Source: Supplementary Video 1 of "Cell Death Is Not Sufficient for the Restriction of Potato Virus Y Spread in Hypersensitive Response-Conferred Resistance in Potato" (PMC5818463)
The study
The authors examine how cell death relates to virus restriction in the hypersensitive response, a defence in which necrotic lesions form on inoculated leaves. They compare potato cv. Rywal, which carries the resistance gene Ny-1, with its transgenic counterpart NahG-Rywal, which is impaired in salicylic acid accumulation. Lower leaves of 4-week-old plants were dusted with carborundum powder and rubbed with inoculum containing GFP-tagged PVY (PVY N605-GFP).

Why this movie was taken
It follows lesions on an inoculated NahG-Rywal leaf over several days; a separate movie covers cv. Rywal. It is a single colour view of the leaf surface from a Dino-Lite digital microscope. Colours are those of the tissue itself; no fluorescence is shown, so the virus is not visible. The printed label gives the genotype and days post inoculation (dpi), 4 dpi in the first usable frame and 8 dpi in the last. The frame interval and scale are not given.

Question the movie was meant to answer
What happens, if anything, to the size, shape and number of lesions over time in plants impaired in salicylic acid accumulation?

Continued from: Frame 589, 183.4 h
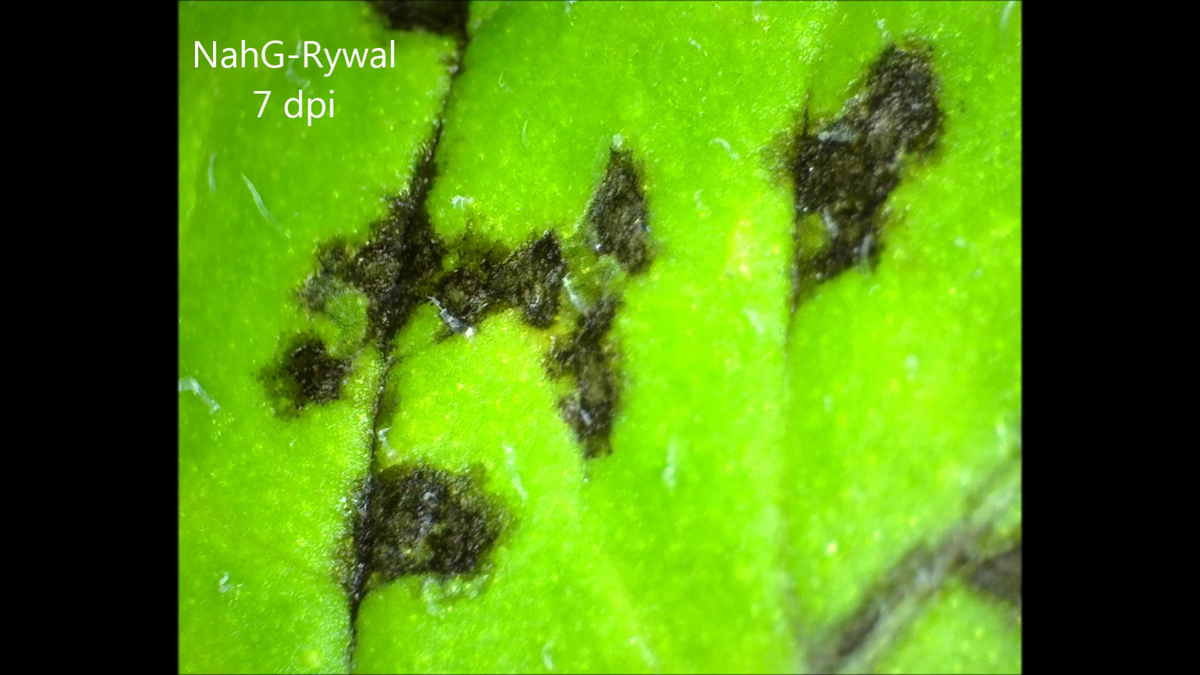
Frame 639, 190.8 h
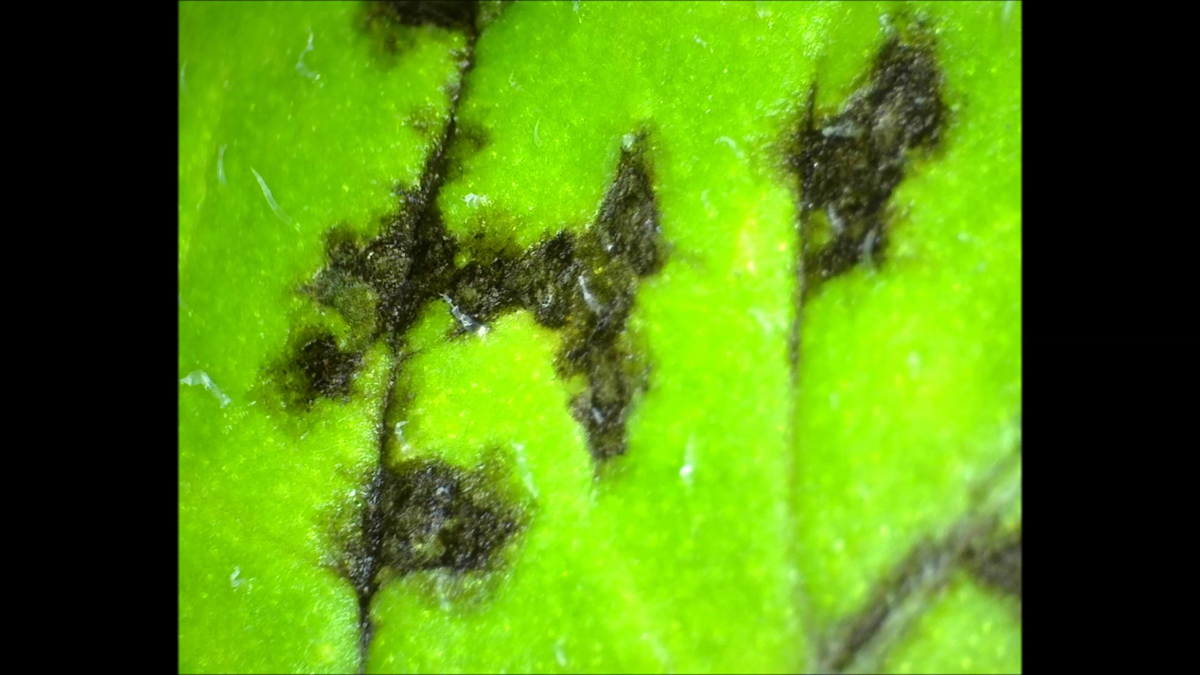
Cell death has entered another pulse, in two steps. First, the collapsed tan tissue between the mid-lamina foci darkens within about two and a half hours, welding the upper lesion, the pair and the tapered lesion into one branched necrosis. Its cells did hold oxidisable phenolics, contrary to one option in my last note, although they have not reached the darkness of the older cores; the patch beside the left vein is still mostly grey-green.

Then, from about 187–188 h, the margins advance. Dull brown patches emerge on both sides of the left vein above the main lesion, the lower-left and tapered lesions gain fringes, and the central-vein streak lengthens downward. The flanking patches suggest PVY moved out from vein-associated cells into the lamina, with death following later. Phloem entry remains unproven.

This timing matches the predicted window and strengthens the case for a daily rhythm, though not for light as its cause. Lesions keep enlarging and merging with salicylic acid impaired, but only Rywal can show whether that impairment is responsible.

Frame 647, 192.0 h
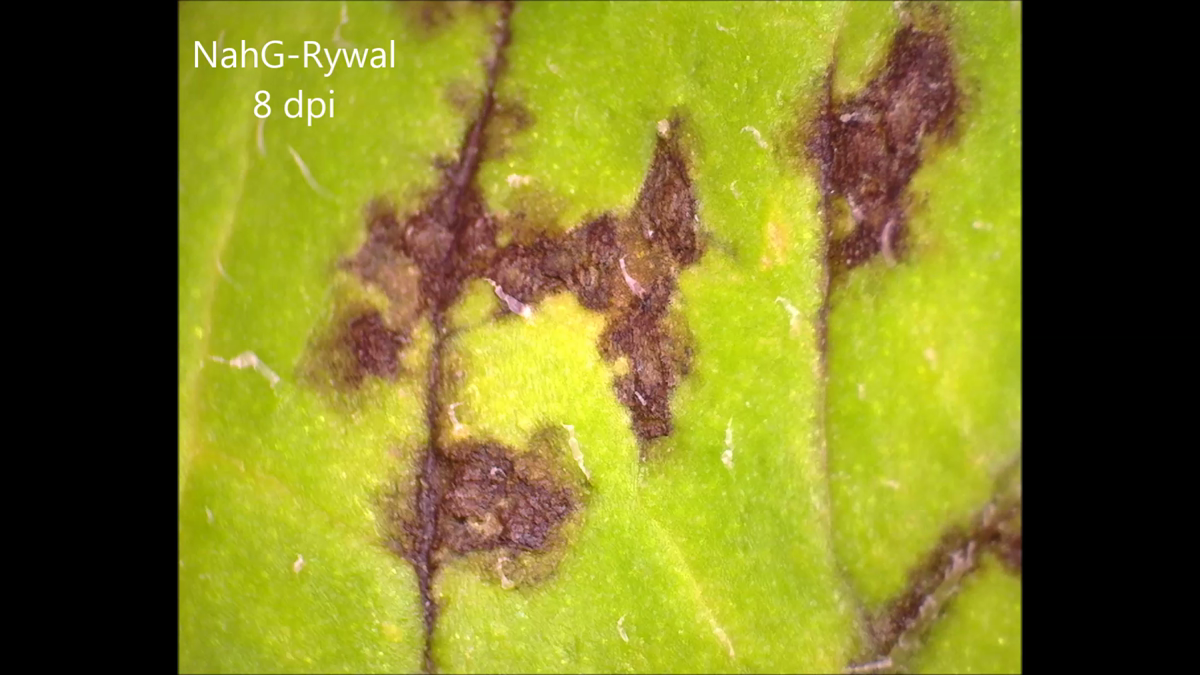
The leaf's lesions hold steady over this last hour: margins, vein streaks and the green notch stay put, and no new focus appears. The lighting reverses again, about eight hours after its last switch, and the patches flanking the left vein still read as brown, confirming real necrosis from the latest pulse.

Tissue at the mid-lamina junction is orange-brown to tan, so its phenolics have not fully oxidised, and the patch beside the left vein also remains tan. Necrosis now encases the large oblique vein and lines the left and central veins. Between the left vein, the branched necrosis and the lower-left lesion, a block of lamina is strongly chlorotic but unbrowned, yellower than tissue away from the lesions. PVY may already be there, invading from several sides, or these cells may be stressed by dying neighbours.

Across 4–8 dpi, lesions grew, became irregular and vein-following, and merged, so separate lesions became fewer. Cell death did not visibly halt lesion expansion with salicylic acid impaired; Rywal must show whether that impairment is why.

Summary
In this Ny-1 potato leaf, virus recognition leads infected cells to collapse and brown as their phenolics oxidise. NahG impairs salicylic acid accumulation, yet about a dozen separate necrotic foci already exist at 96 h. PVY probably spreads between cells through plasmodesmata, but it is not visible here.

Foci first crept outward at their edges. Growth quickened at about 114–120 h, when a brown streak began to follow the left vein, and again from about 135, 163 and 187–188 h, with slow or static periods between. The burst from 135 h fused the lower-left pair, joined mid-lamina lesions and began browning beside the large oblique vein, which necrosis later encased. Some tissue yellowed, collapsed to tan and browned only later; other yellow tissue persisted.

By 192.0 h the left-vein and mid-lamina lesions form one branched necrosis, connected to the lower-left lesion by a dark line along the vein. The central vein is also streaked. Leaf landmarks keep their spacing within about 6%, so the enlargement is real growth.

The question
Lesions kept enlarging from 4 to 8 dpi without visible final containment: necrotic area in the shared view grew roughly tenfold. Their shapes changed from compact spots (96.0 h) to irregular, bridged and vein-following necroses (140.0, 165.3 and 192.0 h). Sizeable separate patches fell from about eight to three through merging. The near flank of the oblique vein browned from about 138.5 h with no visible source, but close to the edge of view; I saw no other clear, enlarging isolated focus.

In the companion Rywal movie, the two lesions followed also enlarged many-fold from 4 to 8 dpi, but stayed separate, compact and off the veins. Confluence and vein-following necrosis, rather than growth itself, separate these two leaves, although the Rywal lesions began smaller, fewer and farther apart. One leaf each cannot prove cause. In earlier work with another PVY strain, control lesions stopped changing after 6 dpi while NahG-Rywal lesions became about twice as large by 10 dpi, and benzothiadiazole treatment restored normal size (PMC3935562). Neither movie shows where virus lies relative to dead cells.

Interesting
Death came in four roughly daily episodes, starting four to six hours into each probable night and fading some hours after it ended. The Rywal lesions also grew fastest after their nights, so the rhythm does not seem to depend on salicylic acid impairment. Light, temperature or an internal rhythm may synchronise collapse of already infected cells; in Arabidopsis, a redox rhythm gates immune-induced cell death (PMC12452835). The timing is well supported, the cause is not; about two hours of recording seem to be missing near 122 h. Test with replicate leaves under shifted light cycles and constant light.

Necrosis ran along the left, central and oblique veins, with patches later flanking the left vein. Vein-associated cells may carry PVY faster, or die more readily. The pattern is certain, the cause is not. Test by GFP imaging, vein cross-sections and virus assays in upper leaves.

Yellowing had different fates: tissue between mid-lamina foci collapsed within hours, while the chlorotic block enclosed by lesions at 192.0 h had not browned. It may be infected, or stressed by dying neighbours. The difference is clear; its meaning is uncertain. Test by following GFP, chlorophyll fluorescence and a cell-death stain in the same tissue.

